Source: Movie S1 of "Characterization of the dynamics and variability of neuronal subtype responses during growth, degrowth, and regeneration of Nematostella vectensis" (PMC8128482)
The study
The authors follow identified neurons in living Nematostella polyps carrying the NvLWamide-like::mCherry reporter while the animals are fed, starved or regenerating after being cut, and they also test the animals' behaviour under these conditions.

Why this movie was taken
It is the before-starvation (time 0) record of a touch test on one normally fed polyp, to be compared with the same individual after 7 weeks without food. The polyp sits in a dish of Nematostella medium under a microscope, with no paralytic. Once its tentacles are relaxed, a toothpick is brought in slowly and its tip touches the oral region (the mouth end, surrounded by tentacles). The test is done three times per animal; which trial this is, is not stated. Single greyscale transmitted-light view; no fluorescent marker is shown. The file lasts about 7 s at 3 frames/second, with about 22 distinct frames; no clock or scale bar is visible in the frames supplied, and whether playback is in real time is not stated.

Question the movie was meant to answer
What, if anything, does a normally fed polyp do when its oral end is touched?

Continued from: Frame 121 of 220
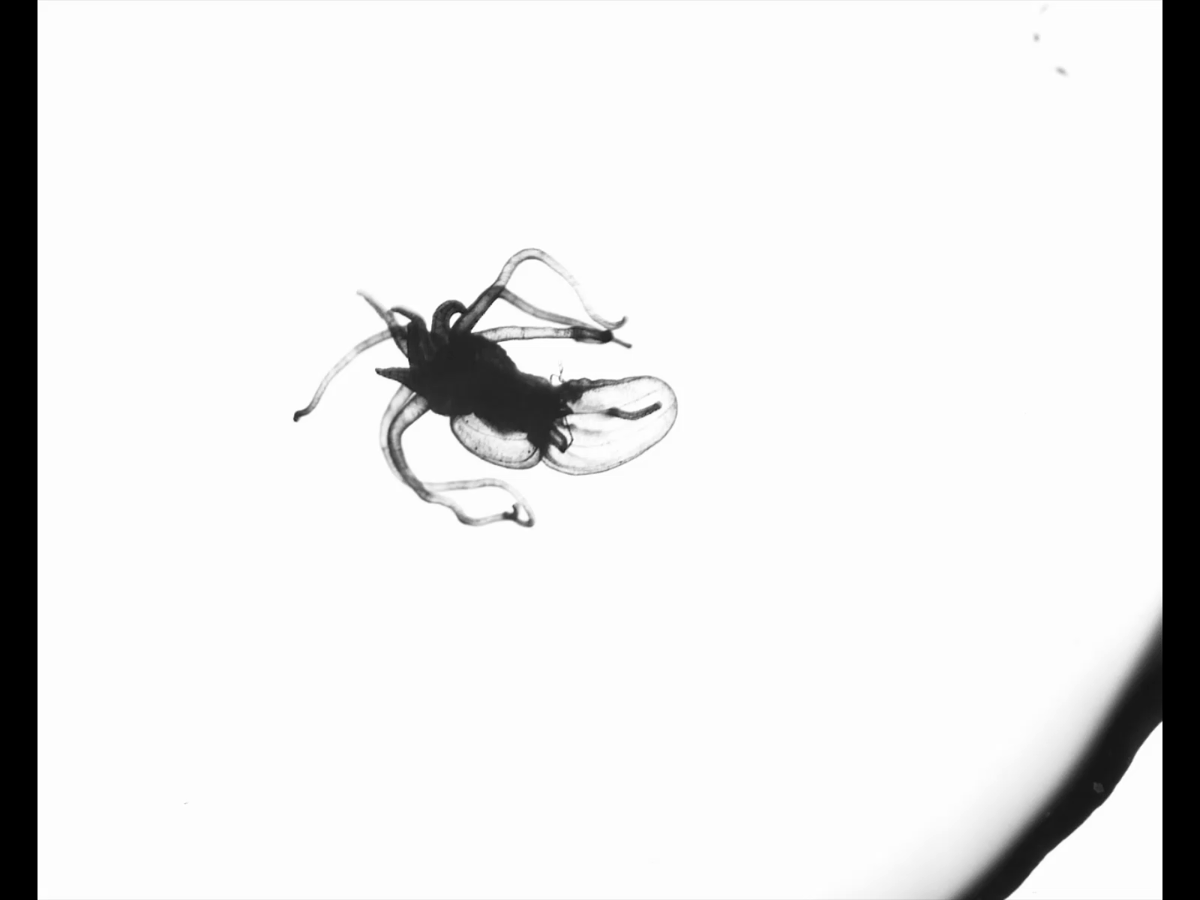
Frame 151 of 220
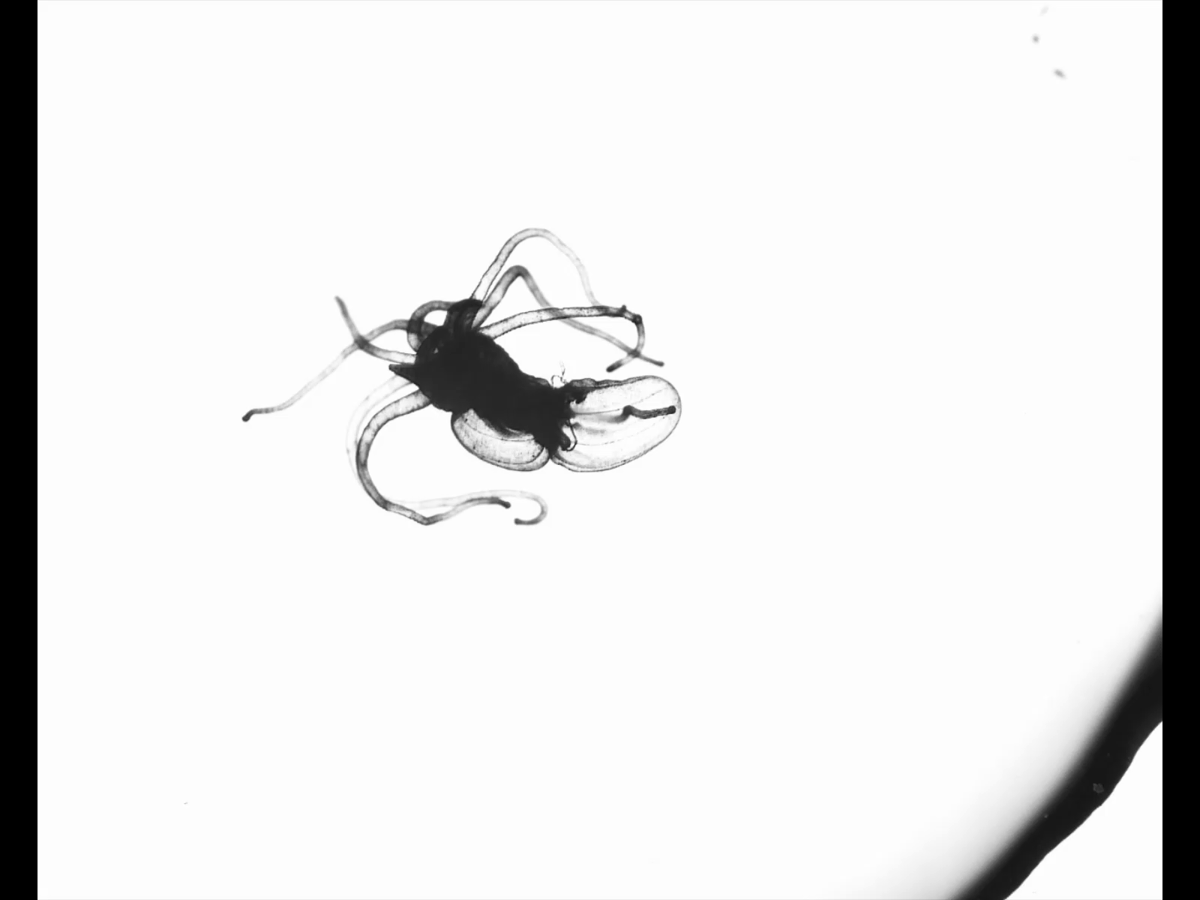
The polyp's tentacles recover well ahead of its column, so the two parts relax on different schedules. Thick, dark hooks beside the mouth unfold: one straightens outward, then becomes longer and paler as it bends aside, and another extends before curving into an arch. Other shafts lengthen steadily: the one reaching farthest ahead of the mouth gains about 40%, and a flanking one about a quarter. Distant particles are almost still now, so water movement is a poor explanation.

Probably longitudinal muscle in these tentacles is relaxing and gut-cavity fluid is refilling them, which supports reading the hooks as muscle shortening. The physa and column bulge barely change in outline, so the volume needed is probably small.

The column remains short, opaque and wrinkled and lengthens by only about 5%, its waist creeping aborally, as expected if the mesentery retractors are still active or relax slowly. The short cone near the mouth has barely lengthened. It was among the tentacles drawn toward the toothpick, so stronger local stimulation may be holding it contracted, but that is a guess.

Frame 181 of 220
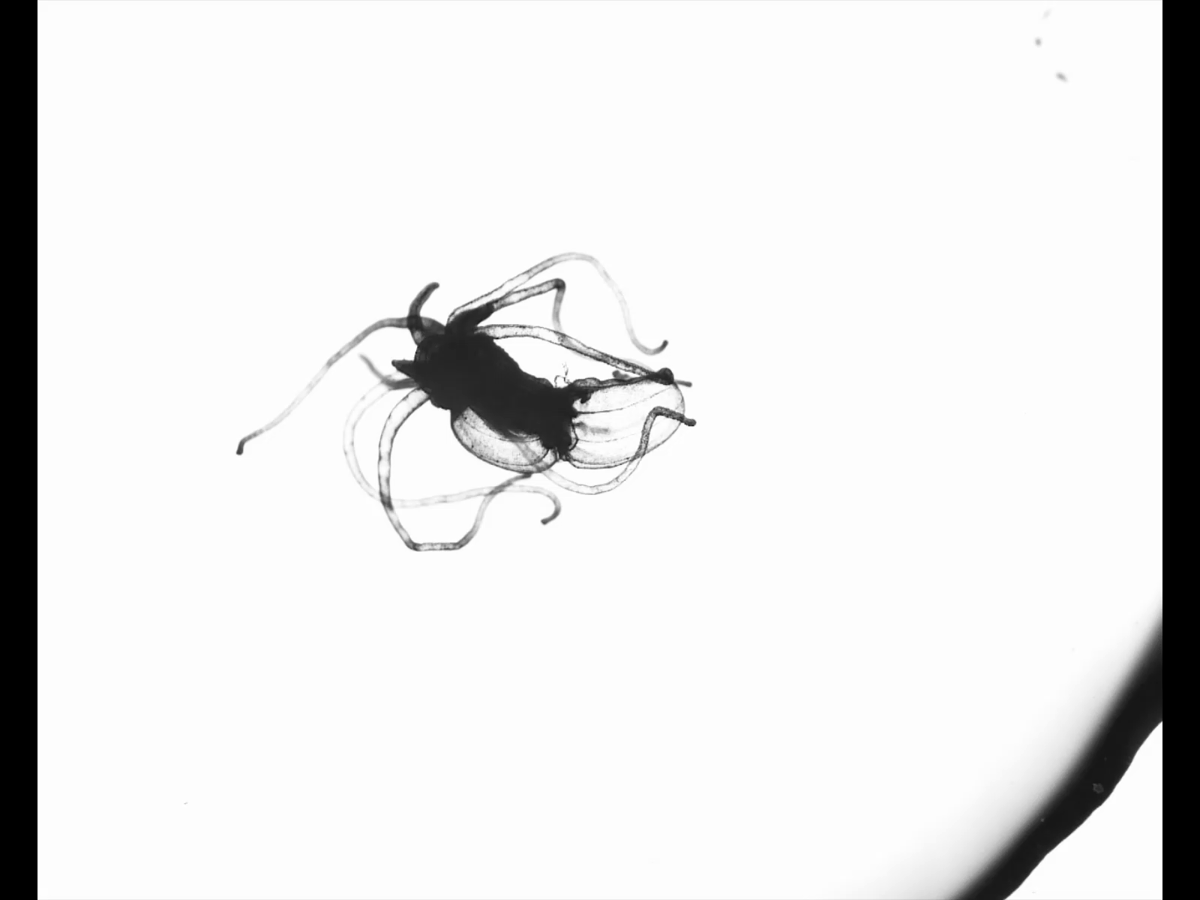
The polyp's tentacles keep re-extending and bending one by one while its column lengthens only slightly, so the two parts are still recovering on different schedules. The tentacle reaching farthest ahead of the mouth gains about 15% more, and a flanking one nearly 20%. The arched tentacle beside the mouth uncurls and points outward, but it is still short and dark, so its longitudinal muscle has probably relaxed only in part. The short cone and a neighbouring stub barely lengthen.

Recovery is not uniform across the crown: the tentacle that had straightened outward now looks shorter and blurred, either shortening again or tilting out of focus.

Flanking tentacles on one side sweep aborally, bringing tips beside the physa. A long tentacle bows out from under the column while its tip stays near the physa's end. Distant particles barely drift, so muscle-driven bending is the better explanation.

The column gains about 4% but stays short and wrinkled, and its bulge and the physa stay inflated. The mesentery retractors therefore probably remain active or are relaxing slowly, with little fluid yet returned orally.

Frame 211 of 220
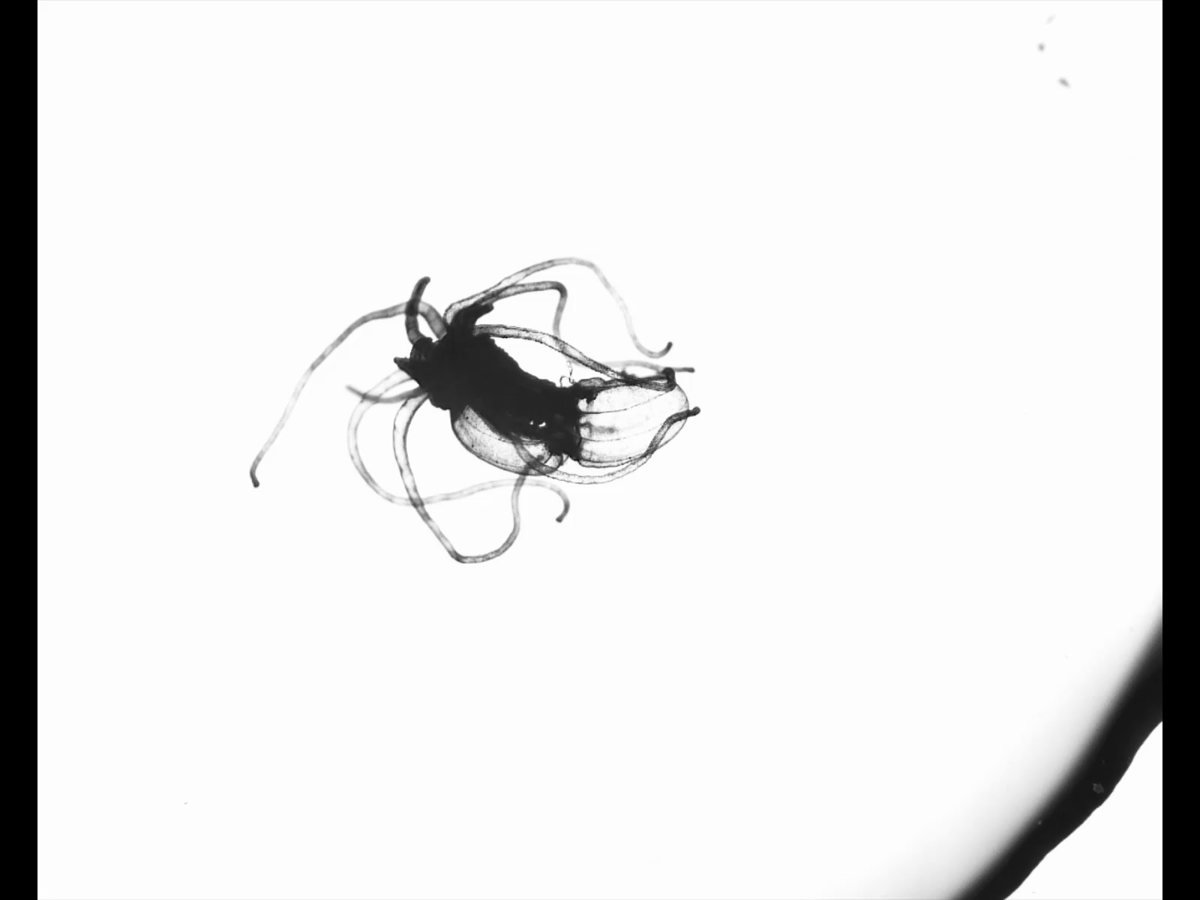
The polyp still holds most of its column contraction, but the column continues to loosen slowly. Small clear gaps open in the opaque tissue just in front of the waist, and the waist and physa shift slightly aborally while the mouth end stays almost in place. The column is now about 13% longer than just after the toothpick left, yet still under three quarters of its length before contact. Partial relaxation of the mesentery retractors could let packed folds separate and the column lengthen, although a slight tilt or shift of folds could also produce the gaps.

The tentacles have recovered further than the column. The long one ahead of the mouth is now about twice as long as just after the touch, and swings its tip aborally. Sharp kinks in the long tentacle below the column smooth into a curve, and another straightens along the physa. Probably longitudinal muscle is easing along each shaft as fluid refills it, although slight water drift could add to the swing. The thick tentacle beside the mouth straightens and lengthens slightly, while the short cone barely changes.

In this trial, then, the touch response shortened tentacles across the crown as well as the column and outlasted contact; away from the mouth, tentacles re-extended well before the column did.

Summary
The polyp moves by working muscle against water in its gut cavity and hollow tentacles, under a nerve net without a brain. Times are playback seconds; real speed is unknown. From 0 to about 2.7 s, the untouched animal bent long tentacles separately while its column and physa stayed nearly unchanged. The toothpick came into view by 2.7 s and covered the mouth end by 3.3 s, when the column bulged and its waist sharpened. By 3.7 s the toothpick had pulled clear, yet the column stayed opaque and about a third shorter, so its mesentery retractors had probably contracted. The physa straightened and broadened without lengthening, probably holding displaced gut-cavity fluid. Tentacles shortened across the crown: those near the mouth became thick hooks or a cone, while flanking ones stayed out at roughly 60 to 75% of earlier flanking lengths. From about 4.3 s hooks unfolded and many shafts re-extended, one about doubling by 7 s. The column regained only about 13% from its shortest and was still under three quarters of its earlier length.

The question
Answered for this one trial, but not for its timing. When touched at the mouth end, this fed polyp shortened its column and its tentacles, without drawing the crown inside. Frames 1 and 81 show the extended baseline, 101 the contact, 111 and 121 contraction persisting after release, and 151 to 211 tentacles re-extending ahead of the column. Persistence after release favours active contraction over squeezing alone. The toothpick hid the mouth, so the movie cannot give the response delay or separate early muscle action from compression. It also covered much of the crown, so the touch was not confined to one point. The same individual's movie after 7 weeks without food also shows withdrawal, leaving mostly stubs, but the touches were not matched, so the two movies cannot rank the responses. One trial cannot show reliability.

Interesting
First, tentacles and column shortened together, but many tentacles re-extended much sooner. In *Nematostella*, touch typically contracts a tentacle locally, and strong, repeated touches recruit column muscle (PMC8846589); tentacle and mesentery retractors are both fast muscles sharing contractile genes (PMC10060217). The lag may therefore lie in nerve input or fluid mechanics rather than muscle speed. By eye, the fed, uncut polyp in Movie S6 shortened its tentacles with little column change, so the two can come apart. I am confident of the pattern, but not the cause. Graded touches to single tentacles, with calcium imaging of neurons and muscle, could test this.

Second, the waist, already present before touch, stayed narrow as the physa broadened and a clear bulge persisted on one side of the column. Ring muscle at the waist might restrict fluid return, making the physa a reservoir. This is speculative; packed folds or a turn of the physa could look similar. Tracer particles in the gut cavity, viewed from two sides, would show the flow.

Third, tentacles pointed toward the departing toothpick, and one stayed a short cone. Sticky threads may have gripped it, with stronger local stimulation prolonging contraction. My confidence is low: *Nematostella* stinging needed prey chemicals as well as touch (PMC10617991), and water dragged by the toothpick, toward which distant particles drifted as it left, could also gather tentacles. Examining the tip for capsules and comparing a smooth probe would help.

